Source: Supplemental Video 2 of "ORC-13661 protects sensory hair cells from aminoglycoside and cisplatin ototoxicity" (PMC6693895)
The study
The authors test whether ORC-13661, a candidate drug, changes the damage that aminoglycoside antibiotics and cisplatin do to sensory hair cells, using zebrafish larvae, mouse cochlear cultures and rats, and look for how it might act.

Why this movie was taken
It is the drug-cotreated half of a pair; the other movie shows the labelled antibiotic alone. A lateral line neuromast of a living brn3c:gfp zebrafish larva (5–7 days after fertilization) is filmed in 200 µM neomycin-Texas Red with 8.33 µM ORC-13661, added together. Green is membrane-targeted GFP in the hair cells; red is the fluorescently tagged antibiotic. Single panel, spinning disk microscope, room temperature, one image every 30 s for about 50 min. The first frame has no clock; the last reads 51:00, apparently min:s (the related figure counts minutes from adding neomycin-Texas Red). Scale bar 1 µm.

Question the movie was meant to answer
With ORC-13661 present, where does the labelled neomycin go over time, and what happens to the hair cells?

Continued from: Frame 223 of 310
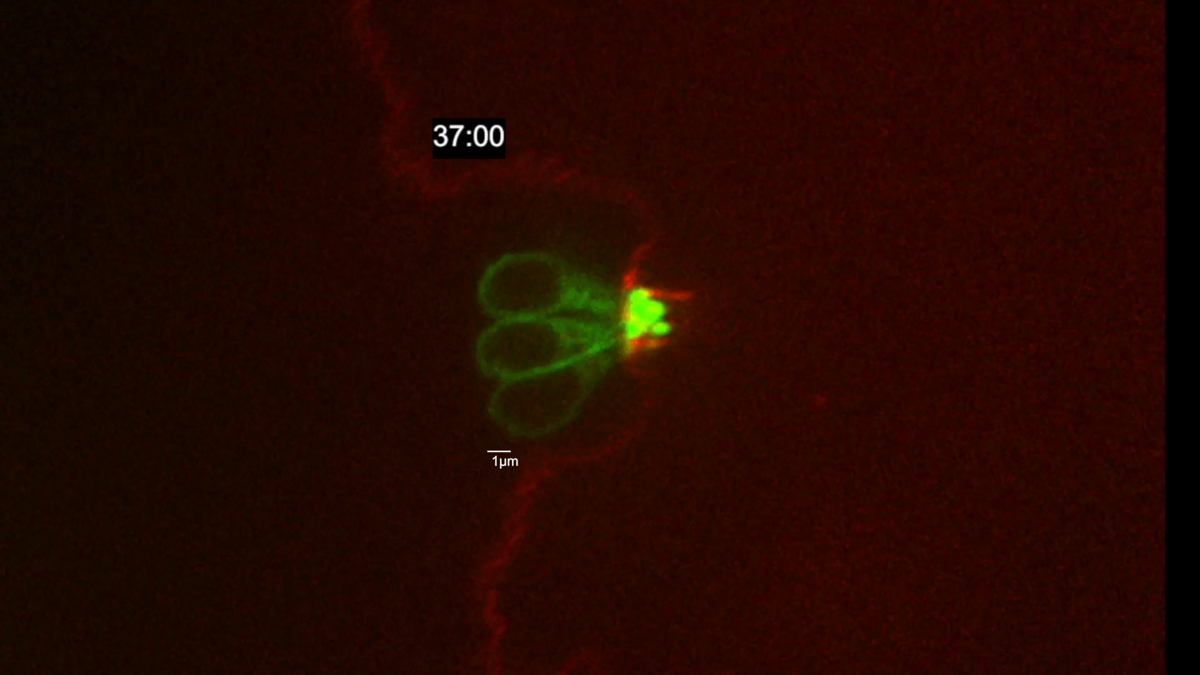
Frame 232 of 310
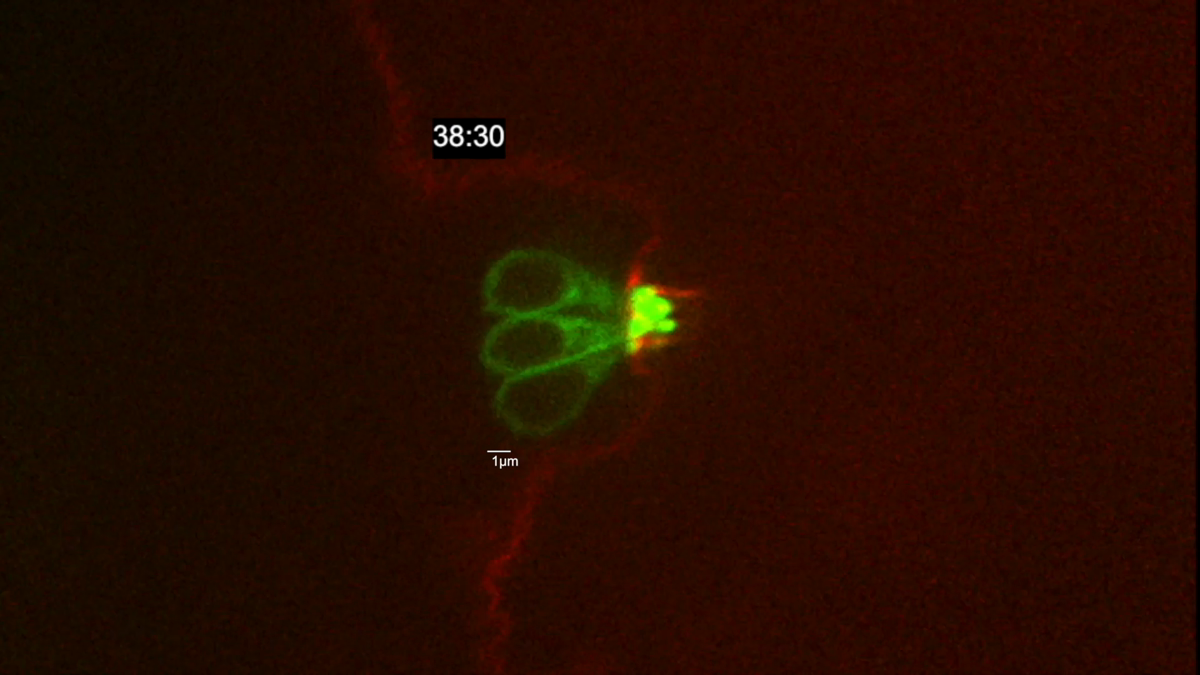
The hair cells still exclude neomycin to the limit of detection at 38:30, and nothing about their state has visibly changed. Their nuclear regions show no Texas Red above the slightly raised background, the necks stay only slightly above it, and there are no lysosome-like spots, while the drug stays on the skin, the apical surface and the probable kinocilia. The softer skin line and slightly different cell outlines appear along with a small shift of the whole field, so they probably reflect refocusing rather than drug release or cell shrinkage.

GFP in the cell bodies is a little brighter again, so the dimming I noted earlier was probably at least partly focus rather than bleaching, and it gives no sign of membrane loss. All three cells keep continuous membranes and attached bundles, without blebbing. This continues to fit ORC-13661 restricting entry, but adds no new test of the transduction channels themselves.

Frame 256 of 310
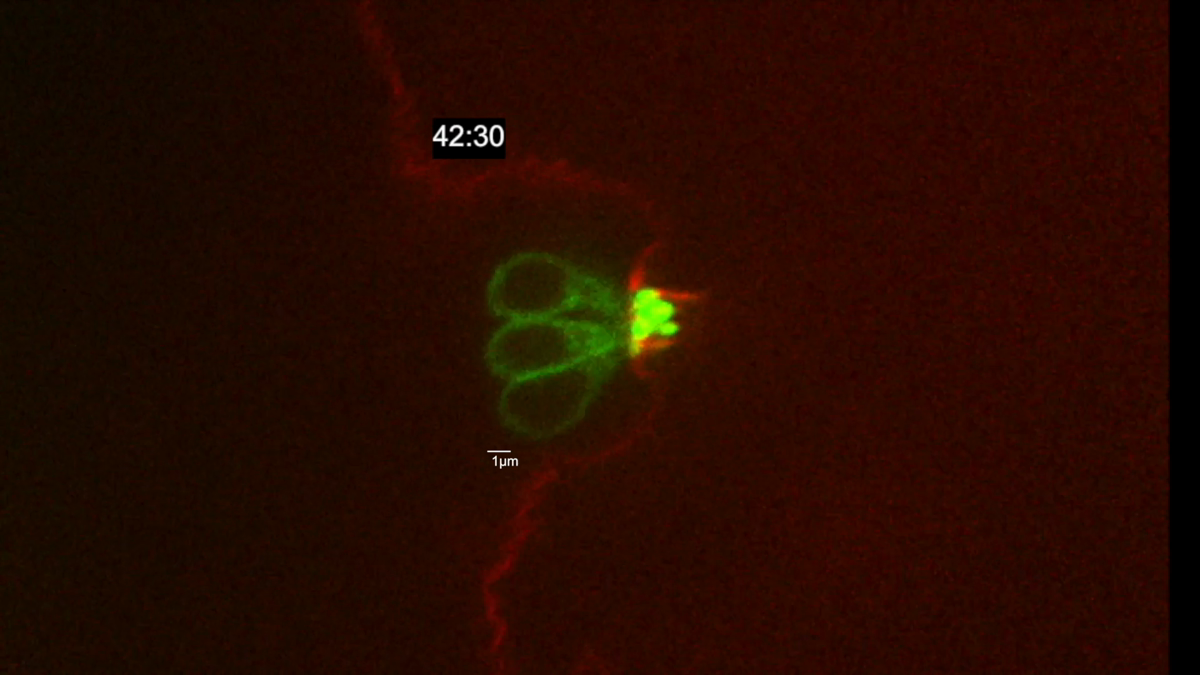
The hair cells remain intact and without clear neomycin inside through 42:30. The nuclear regions show no Texas Red beyond the surrounding haze, the necks are still only slightly brighter than it, and no lysosome-like spots have appeared, while the drug stays on the skin, the apical surface and the probable kinocilia. The bath changes little and the skin and bundles gain slightly, so the cells are still exposed to the drug and loss of drug from the water does not explain their dark interiors.

The basal outlines look slightly rounder and dimmer, and the bundle separates into clearer spots. The larva is drifting and the recording has been shifted to follow it, so a slightly different optical plane through the same cells is more likely than shrinkage or bundle splaying. All three membranes stay continuous without blebs.

This continues to fit ORC-13661 restricting entry, probably at the transduction channels. A slow leak too weak to detect remains possible, but it has caused no visible injury so far.

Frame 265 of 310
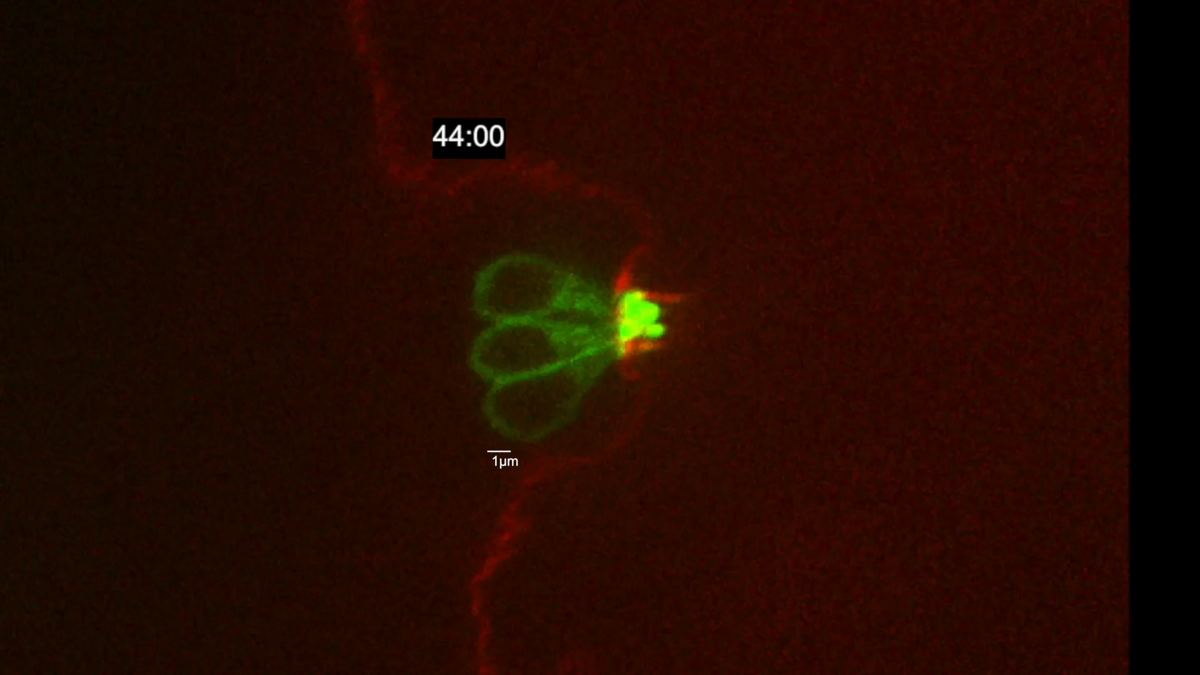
The hair cells have not visibly changed by 44:00: they stay intact and show no clear neomycin inside. Their nuclear regions are no brighter in Texas Red than the neighbouring tissue, the necks remain only slightly above it, and no lysosome-like spots have appeared, while the drug still marks the skin, the apical surface and the probable kinocilia. A small spot of mixed drug and GFP signal beside the bundles was clearer around 43:00 to 43:30 and then faded without moving into a neck, so it is probably surface-bound drug passing through focus rather than a packet being taken in.

The bundles again look more merged and the basal outlines less rounded, which supports my reading that the earlier differences came from the optical plane as the larva drifts. All three membranes remain continuous, without blebs. The result still fits sustained restriction of entry by ORC-13661, but this interval does not separate channel block from other causes of low uptake.

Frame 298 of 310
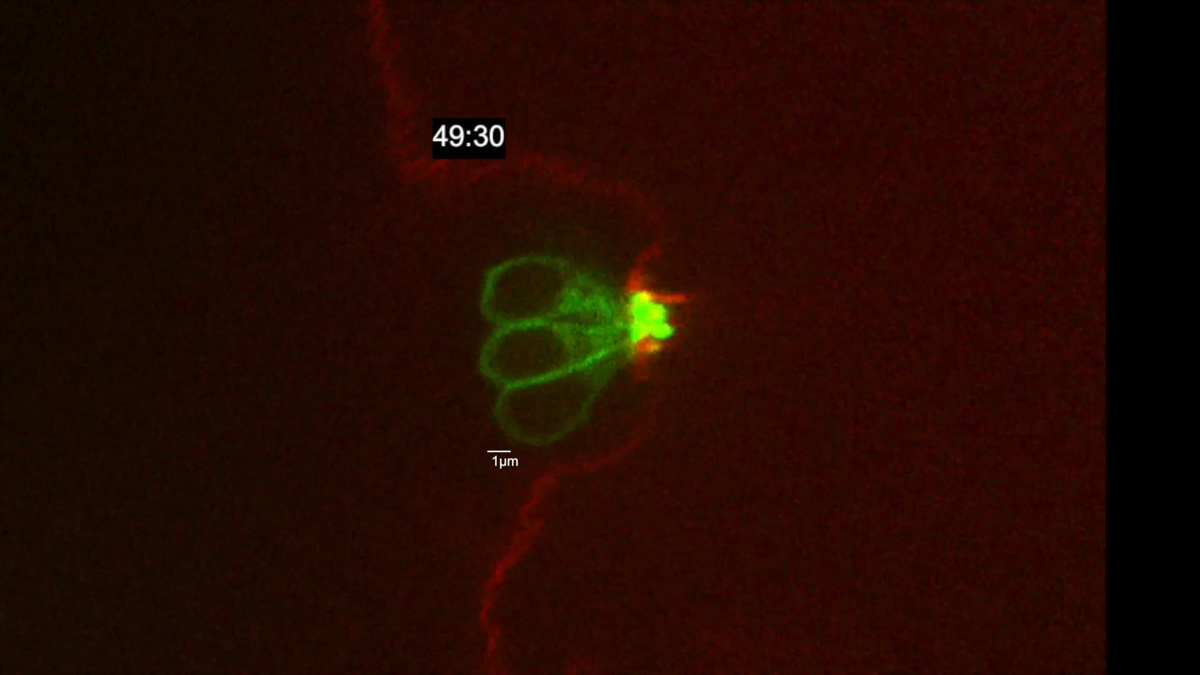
The hair cells come through almost 50 minutes in neomycin without injury, but one of them now shows a first sign of drug inside. From about 46:30 a small, faint Texas Red spot sits in the neck of the middle cell, next to the nucleus. It is about a third brighter than the cytoplasm around it, stays in the same place through 48:30, and is weaker at 49:30. It has no matching GFP spot and was not visible before about 45:00. It is probably a lysosome or endocytic vesicle that has collected a little neomycin, or one that has drifted into focus. In other work neomycin-Texas Red does gather partly in late endosomes and lysosomes [PMC11602426].

Elsewhere the nuclear regions remain as dark as the neighbouring tissue and the necks are only slightly brighter, while the drug still marks the skin, the apical surface, the bundles and the probable kinocilia. The separate mixed spot beside the bundles also reappears without moving inward, so it still fits surface-bound drug. The basal membranes are again crisp and continuous, so the earlier dimming was probably mostly focus.

Entry therefore looks strongly restricted rather than absolutely prevented, and such a small vesicular load is tolerated so far. In the companion movie without ORC-13661, one hair cell's neck is already several times brighter than the bath by 12:00. That supports ORC-13661 limiting entry, probably at the transduction channels, though only recordings could show block directly.

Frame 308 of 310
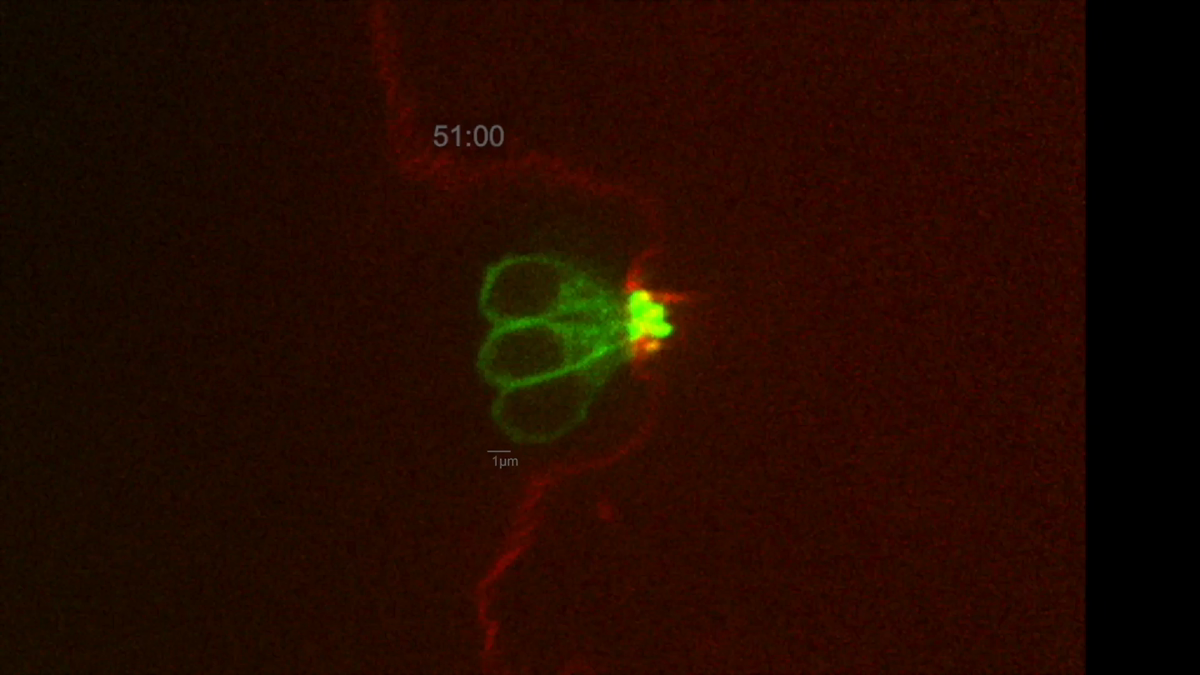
The hair cells end the recording with intact membranes and almost no neomycin inside. At 51:00 their nuclear regions match the haze of the neighbouring tissue and the necks are only slightly brighter. The faint spot beside the middle cell's nucleus is clear once more at 50:30 and no longer stands out at 51:00, so it probably moves in and out of focus. The drug remains in the bath and on the skin, the apical surface, the bundles and the longest probable kinocilium, so the cells are still exposed. The denser GFP texture in the necks fits the usual focus variation. All three bundles stay attached, without blebbing or cell loss.

With ORC-13661 present, labelled neomycin therefore binds outside these cells, builds up at their bundles and hardly loads their cell bodies. This fits protection by restricting entry, probably through the transduction channels, better than protection after uptake alone. When I said the cells survive, that holds only for these 51 minutes: death that comes later, or faint uptake masked by bright GFP, would not be seen here.

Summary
Lateral line hair cells sense water flow through apical bundles, whose transduction channels admit cations when deflected. In other work, aminoglycosides enter hair cells mainly through these channels, and ORC-13661 is a high-affinity permeant blocker of them [PMC8133782]. Here, three hair cells meet neomycin-Texas Red together with ORC-13661. No drug is visible at 00:00. By 00:30 it appears in the bath and on exposed surfaces, and by 03:00 it marks the skin, the apical surface beside the bundles and the probable kinocilia. The bath levels off by about 12:00, but the bundles and skin go on gaining drug, the bundles until the end and the skin until about 43:00. This fits a polycationic drug binding slowly to negatively charged surfaces. The nuclear regions stay as dark as unlabelled tissue and the necks are brighter by only about a tenth, which may be haze. One faint spot, probably a vesicle holding a little drug, appears in the middle cell's neck from about 46:30. The cells keep continuous membranes and attached bundles, without swelling, blebbing or loss. ORC-13661 probably limits drug entry, most plausibly at the transduction channels.

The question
With ORC-13661 present, labelled neomycin collects on the outside of the neuromast and at the bundles but hardly loads the cell bodies, and all three visible cells stay intact for 51 minutes. The outside labelling and dark interiors show at 05:30 (frame 34), 25:00 (frame 151), 42:30 (frame 256) and 51:00 (frame 308). The companion movie without ORC-13661 gives the contrast: Texas Red already brightens necks by 03:00, one cell's neck exceeds the bath about fivefold by 12:00, and another cell fills by 18:30, then narrows, blebs at its apex around 30:00 and breaks up after about 42:00. Two cells there load much less and persist, so cells differ in uptake and three cells in one larva are a small sample. In this movie the necks never exceed the bath. Channel activity was not measured, faint uptake under bright GFP could be missed, and later death was not followed.

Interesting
1. The middle cell gains a faint Texas Red spot beside its nucleus at 46:30 to 48:30 (frame 284), again at 50:30. Neomycin may leak in slowly and be stored in a lysosome, or arrive by apical endocytosis. The spot is well above noise, but its identity and whether it formed then or drifted into focus are uncertain. A lysosome marker, Z-stacks and a longer recording would test this.

2. The bundles' Texas Red above the bath grows roughly threefold from 05:30 to 50:00, while the bath rises by only about a quarter. Neomycin may bind stereocilia or be held at the blocked channels. The gain is fairly certain, though focus and saturated GFP limit its precision. Washout with unsaturated imaging, and transduction mutants, would separate these.

3. The longest probable kinocilium steadily loses about half its visible length and swings to lie nearly straight out by about 25:00, then stays so. The other processes shorten and the bundles shift slightly against the cell bases, so a slow tilt of the tissue is the likeliest cause; bending or a cupula change is less certain. Z-stacks with a ciliary marker, with and without each drug, would tell.

